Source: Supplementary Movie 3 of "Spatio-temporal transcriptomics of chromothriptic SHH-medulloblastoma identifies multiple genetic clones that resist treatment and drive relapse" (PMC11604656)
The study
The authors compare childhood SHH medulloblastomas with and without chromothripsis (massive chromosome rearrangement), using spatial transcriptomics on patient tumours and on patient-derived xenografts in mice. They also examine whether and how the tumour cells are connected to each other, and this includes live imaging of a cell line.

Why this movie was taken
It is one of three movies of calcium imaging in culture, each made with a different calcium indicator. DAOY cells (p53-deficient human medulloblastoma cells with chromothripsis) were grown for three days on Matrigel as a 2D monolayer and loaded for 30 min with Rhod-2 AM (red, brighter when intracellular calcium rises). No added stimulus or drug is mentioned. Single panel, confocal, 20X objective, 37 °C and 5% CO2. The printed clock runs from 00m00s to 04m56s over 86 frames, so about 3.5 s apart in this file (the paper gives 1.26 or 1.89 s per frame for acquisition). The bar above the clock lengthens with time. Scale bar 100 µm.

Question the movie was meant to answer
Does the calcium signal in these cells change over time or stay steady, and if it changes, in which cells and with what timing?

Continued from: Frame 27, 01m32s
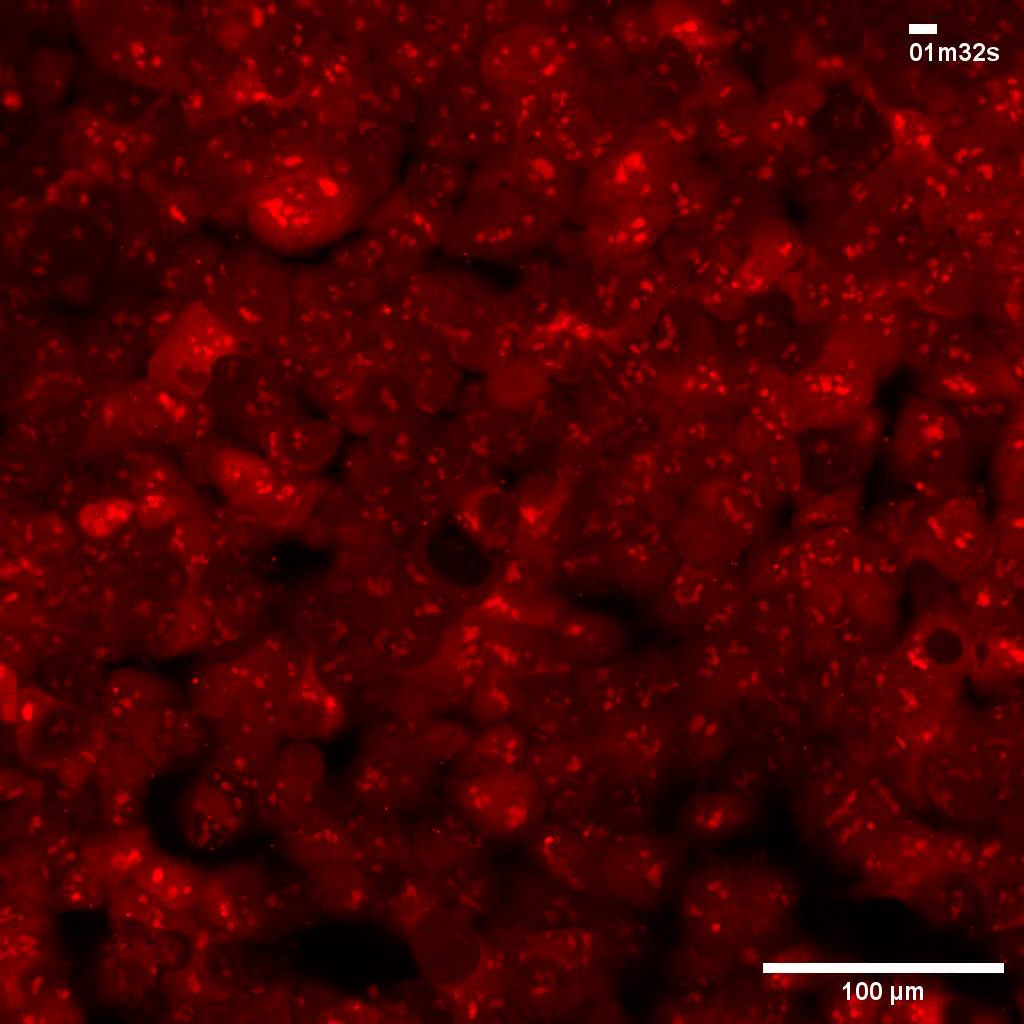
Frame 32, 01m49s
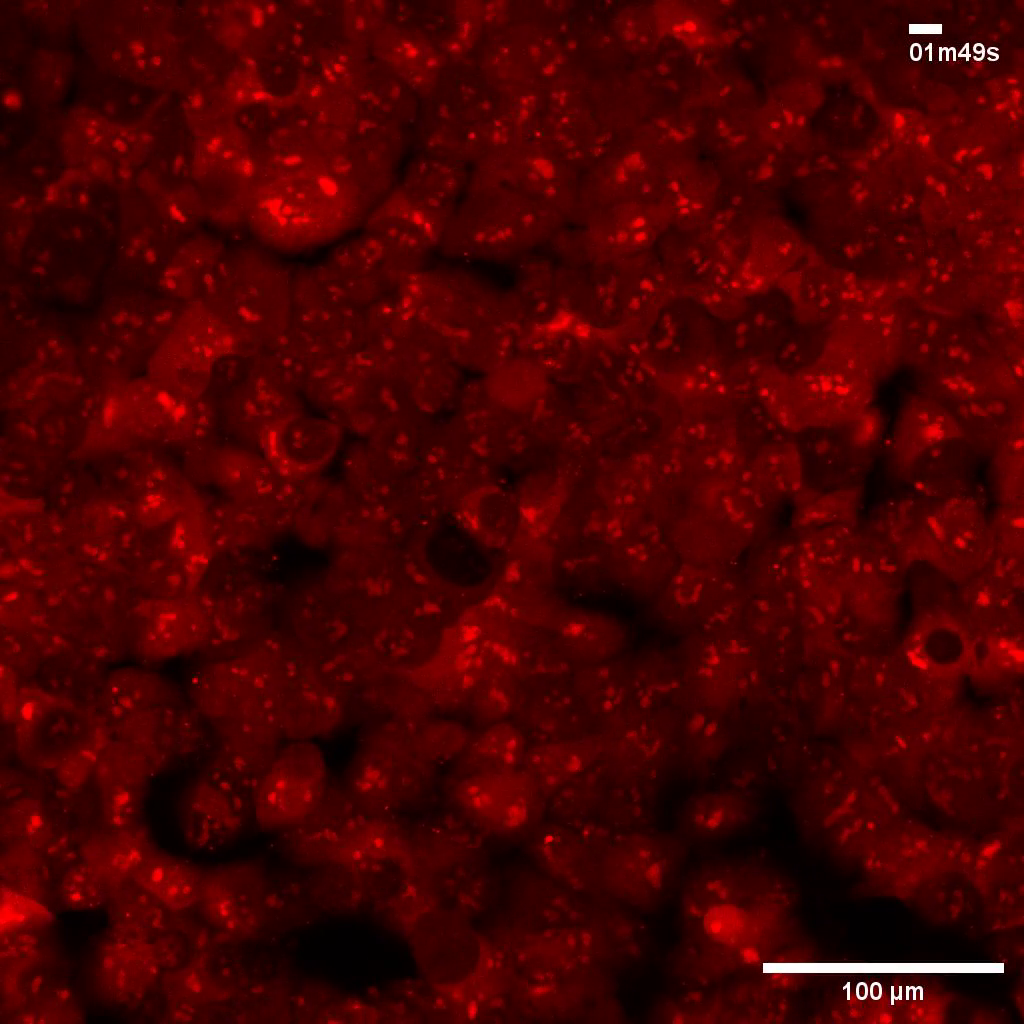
DAOY cells keep firing separately, and several now start almost together far apart. Between 102 and 105 s a cell at the sheet's edge jumps to strong Rhod-2 signal, and it is the corner cell that was bright at 7-13 s, now firing again about 100 s later. Another about 290 µm away, bordering the large gap, climbs over the same seconds and is brighter at 109 s. Calcium waves in astrocyte sheets travel at roughly 9-23 µm/s (PMC5640625), so one could not cover that distance in a few seconds. Coincident independent firing is more likely, though a shared earlier cue cannot be excluded.

The angular cell fires once more, a smaller transient that peaks near 100 s and fades by 109 s, about 21 s after the one before. The compact cell is largely back down by 102 s, but the elongated one clears slowly and is still about half raised at 109 s. A cell between two gaps peaks around 100-102 s and fades by 109 s. A second crescent-shaped cell, curved around a dark round body, climbs from about 90 s to a peak near 105 s, while the central crescent cell stays dim. As the angular cell declines, the triangular cell against it brightens by 109 s; short-range IP3 or ATP signalling could link that pair, but one sequence cannot prove it.

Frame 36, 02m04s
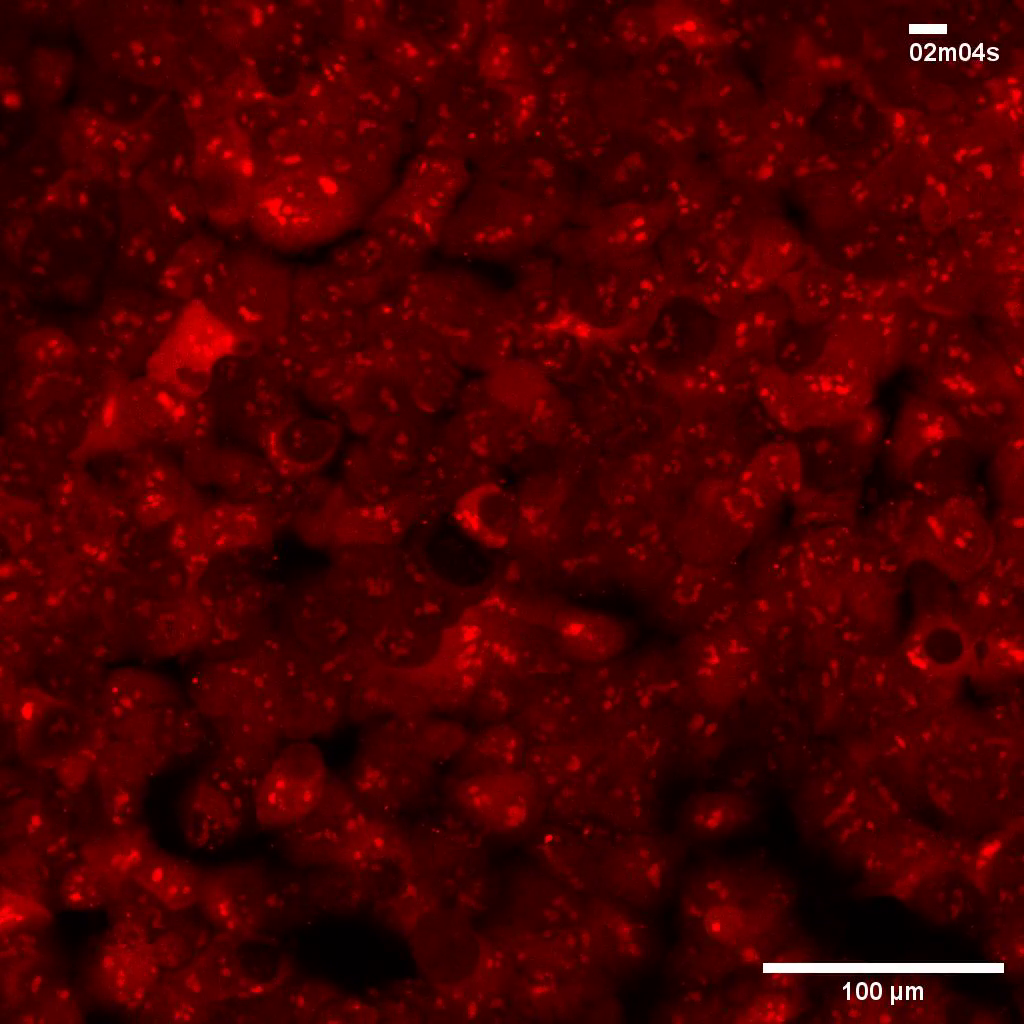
The DAOY sheet keeps firing without a stimulus, and the angular cell does so almost rhythmically. Its Rhod-2 signal is lowest near 115 s, climbs by 120 s and is strongly bright at 124 s. Its peaks at about 34, 60, 79, 100 and 124 s are 19-26 s apart, which would fit a cycle that must reset before each release, with SERCA refilling the store and IP3 receptors recovering from inactivation. In other cells, intervals between IP3-driven spikes combine such a recovery time with a random wait (PMC12373179), so some scatter is expected. Paced calcium entry could look the same. The triangular cell just below is brightest at 115 s and fades as the angular cell climbs, but it has risen only twice while the angular cell has fired five times, so they do not regularly take turns. The dark neighbour still does not respond.

About 140 µm away, the central crescent cell also rises by 120 s, and an elongated cell beside the domed one is brighter by 124 s. A cell bordering a central gap starts earlier, by 115 s. The strongly bright cell at the sheet's edge dims only slightly, so transients differ widely in length between cells. No front links these scattered cells, so sheet-wide coordination remains unsupported.

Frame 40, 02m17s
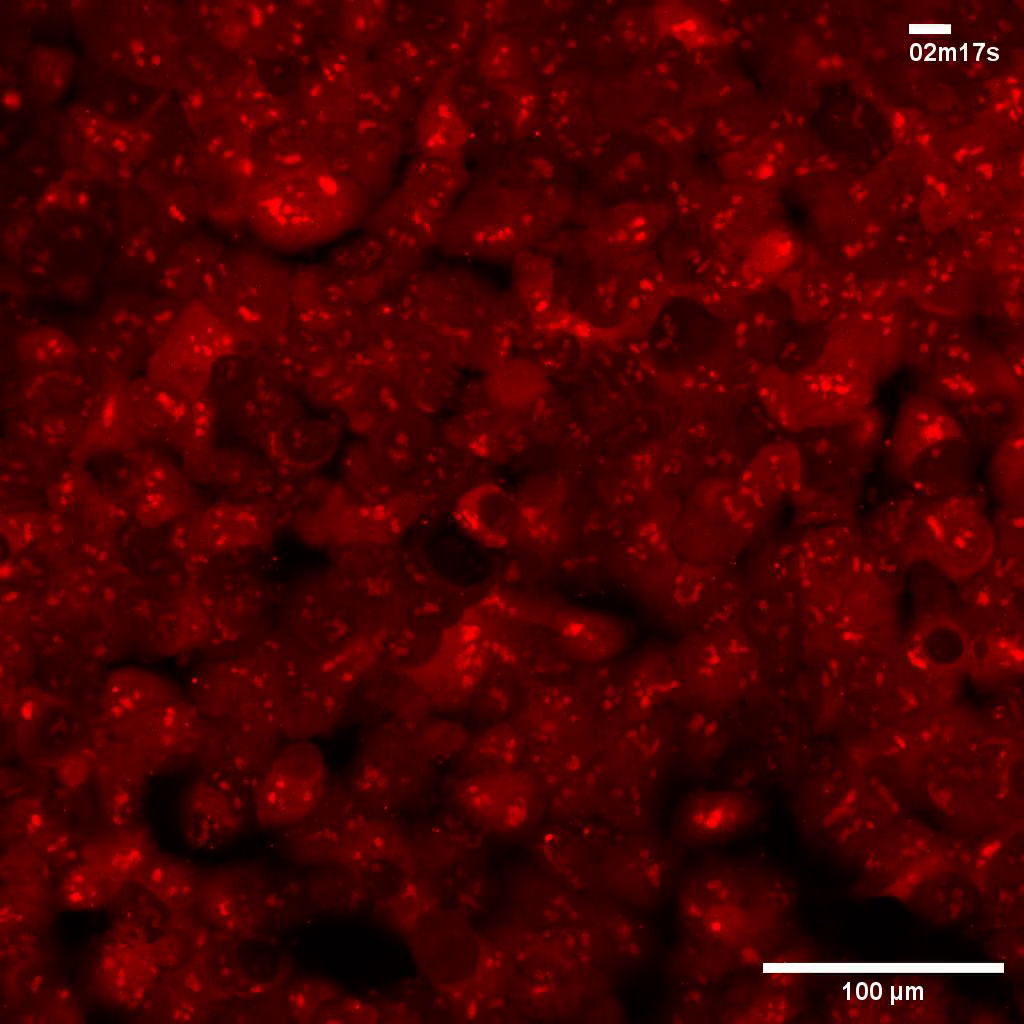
The angular DAOY cell now clears its calcium load: its Rhod-2 signal holds through 126 s, falls clearly by 130 s and has lost most of its gain by 137 s, so this transient lasts roughly 15-20 s. Its dots stand out again as the diffuse signal drops, which would fit pumping of cytosolic calcium by SERCA and the plasma membrane while mitochondria or trapped dye stay bright. The triangular cell does not rise in turn, which weakens any idea of reciprocal handoff, and the dark neighbour stays dark. A row of dots in the cell directly below does brighten from 130 to 137 s, as it did near 51 s, but not after the angular cell's other transients, so this may be chance.

Activity moves to separate sites. A compact cell toward one edge climbs from 130 s, a cell about 100 µm away beside a small gap is clearly up by 134 s, and one at the large gap, over 200 µm off, brightens over the same seconds. A cell near the domed one climbs from about 130 s too and is strong at 137 s. No front links them, so independent release or entry remains the simplest reading, with undetected coupling still possible.

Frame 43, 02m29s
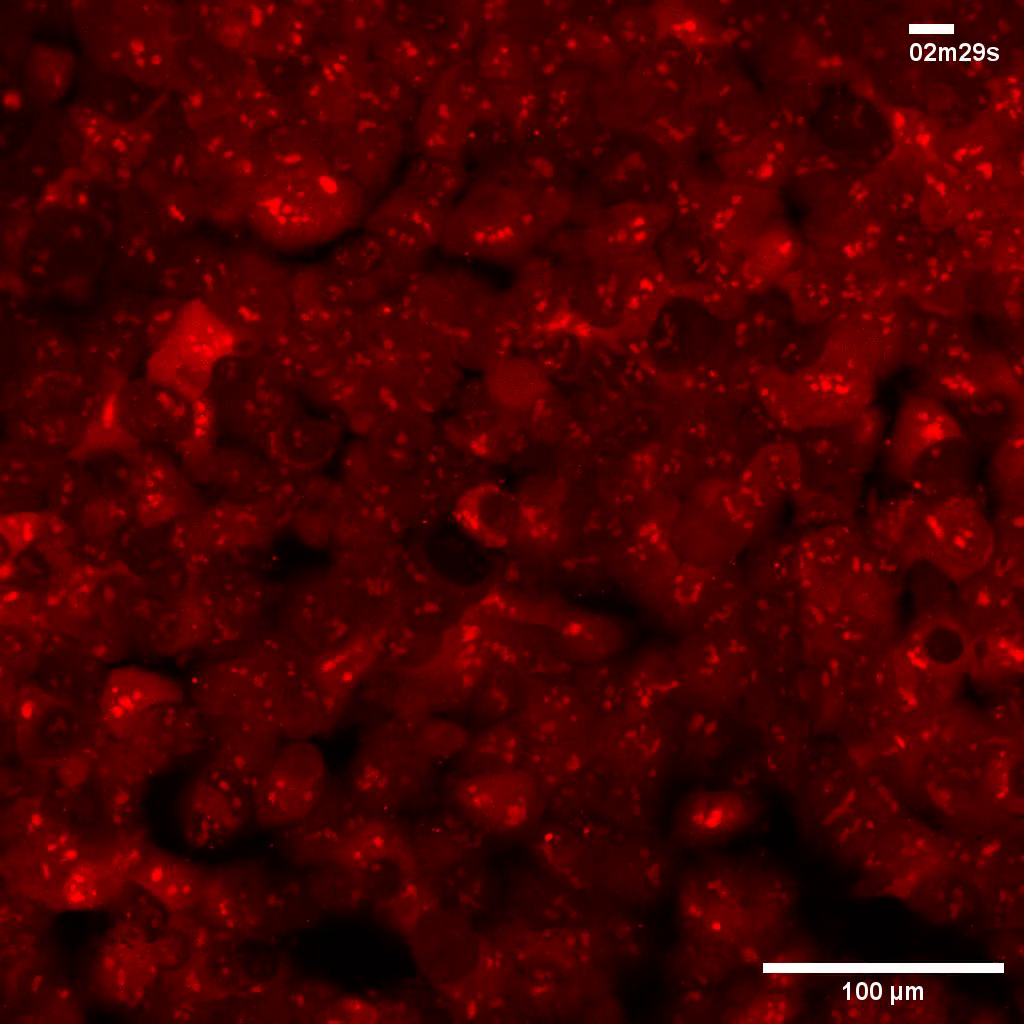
The angular DAOY cell fires again: its Rhod-2 signal is modest at 137-141 s, edges up by 143 s and is strong across the body at 149 s. It has now peaked near 34, 60, 79, 100, 124 and 149 s, a fairly steady spacing of 19-26 s that would fit a store refilled by SERCA and released again through IP3 receptors each time it recovers, although paced calcium entry could do the same. Its dark neighbour again stays dark. A broad cell just below, which had brightened gradually since about 80 s, dims through 143-149 s. That single slow rise spanned several of the angular cell's transients, so the two are not alternating.

The small triangular cell beside this pair, a cell at the sheet's edge about 100 µm away and a cell bordering a gap about 150 µm away climb over the same seconds. Cells between them stay low, so any shared cue skips most neighbours. A cell beside another gap, high at 137 s, fades steadily and is back near its resting level by 149 s. The 143-149 s clock jump could hide a brief wave.

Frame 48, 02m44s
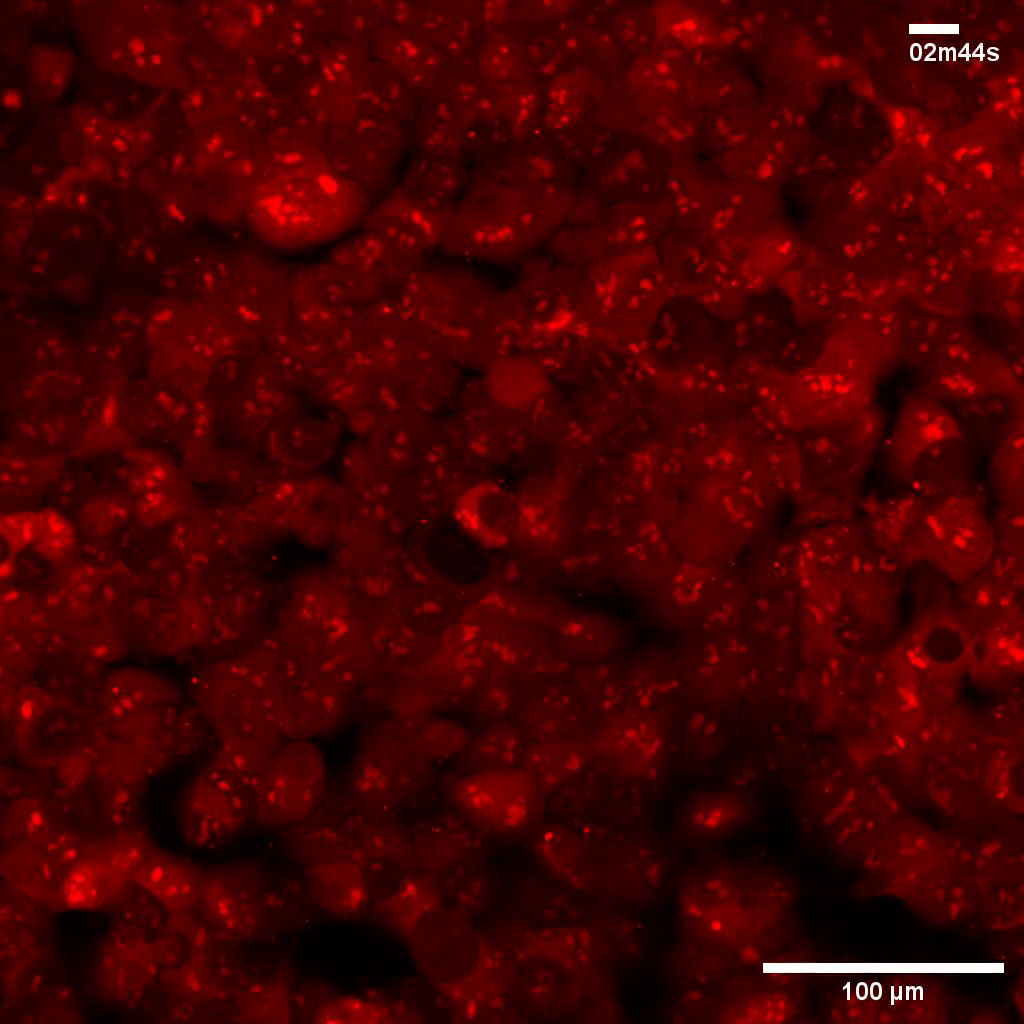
The angular DAOY cell ends its latest transient with very fast clearance: its Rhod-2 signal is still strong at 151 s, loses most of its gain by 154 s, then sinks slowly to near its neighbours' level by 164 s. Rapid pumping or mitochondrial uptake after release stops would fit the steep phase, and slower pumping the tail. The triangular cell beside it and the cell bordering a gap below also fade, the latter more gradually.

A cell near the vacuole-like space, over 300 µm away, is clearly up by 154 s, brightest around 156 s and lower by 164 s, too distant for a wave from the angular cell. Closer by, a small cell about 70 µm from the angular cell brightens at 156-160 s, and another about 55 µm farther on follows at 160-164 s. That spacing would permit slow IP3 or ATP spread, but no continuous front joins them, so independent firing remains equally plausible.

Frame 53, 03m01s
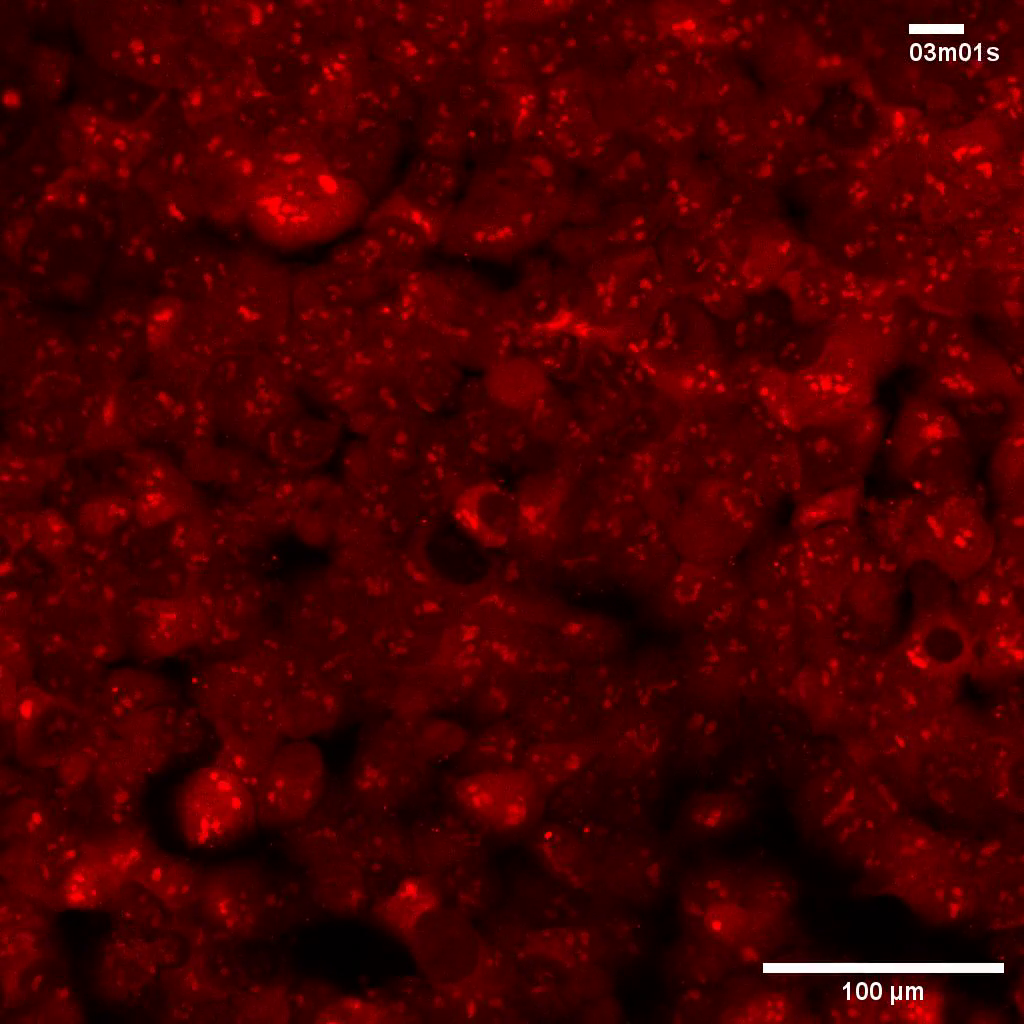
A rounded DAOY cell mostly surrounded by a cell-free gap now builds a calcium rise of its own. Its Rhod-2 signal starts up around 173 s, is clear at 177 s and is highest at 181 s. This gradual climb over about 8 s would fit IP3-receptor release, or calcium entry, that outpaces pumping only slowly. Its bright dots intensify with the cell body, perhaps from mitochondrial uptake, though overlapping cytosolic signal could do the same. The oval cell against its side stays steady, so what little contact this cell has does not visibly share the rise.

A cell about 80 µm away brightens between 173 and 177 s, and one roughly 90 µm off, beside another gap, is clearly up at 181 s. A narrow cell nearly 300 µm away brightens over the same seconds, too far for a typical wave. Meanwhile, a cell at the sheet's edge loses its signal, largely by 173 s. Independent timing remains the simplest reading, though the 164-170 s clock jump hides several seconds.

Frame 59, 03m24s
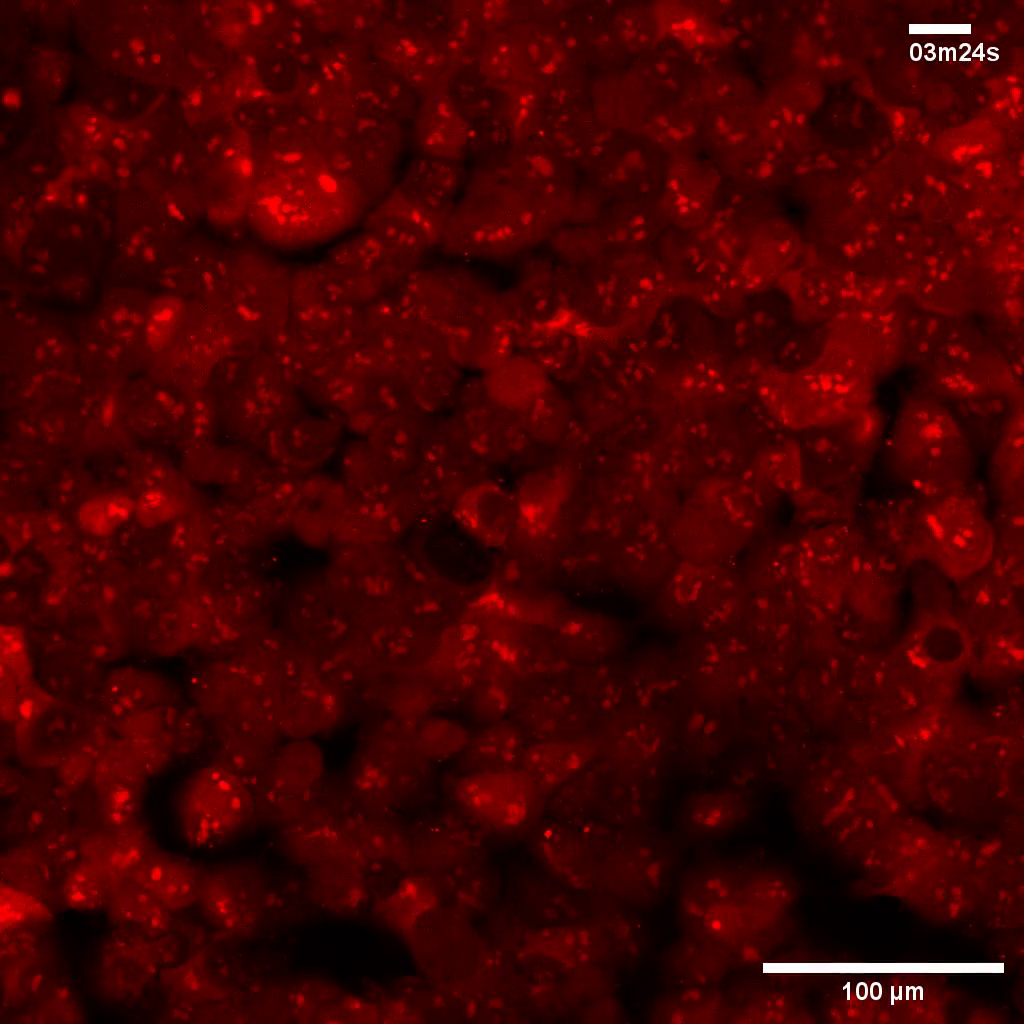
A cell at the sheet's edge now fires while the rounded, gap-surrounded DAOY cell recovers. The edge cell's Rhod-2 signal climbs from about 187 s, is highest near 190-194 s and is clearly lower by 200 s, yet remains raised at 204 s. Store release or calcium entry, then pumping that outlasts it, would fit. The rounded cell loses its diffuse signal gradually after about 188 s while its dots persist, so its rise was mainly cytosolic, with mitochondria or trapped dye staying bright.

About 110 µm along the same edge, the corner cell is strongly bright by 200 s, its third firing, after those near 7 and 109 s. That delay would permit a wave of ordinary speed, but cells between them show no clear relay, and the 194-200 s clock jump hides the onset. The compact cell, about 65 µm from the first, also brightens by 194 s, again its third firing after 13 and 90 s, as its immediate neighbour gains more modestly, a possible sign of local coupling. Two cells that each return at intervals of about 80-110 s can easily coincide by chance. Near the centre, the crescent-shaped cell beside the dark space dims as the cell next to it brightens, so even adjoining cells still disagree.

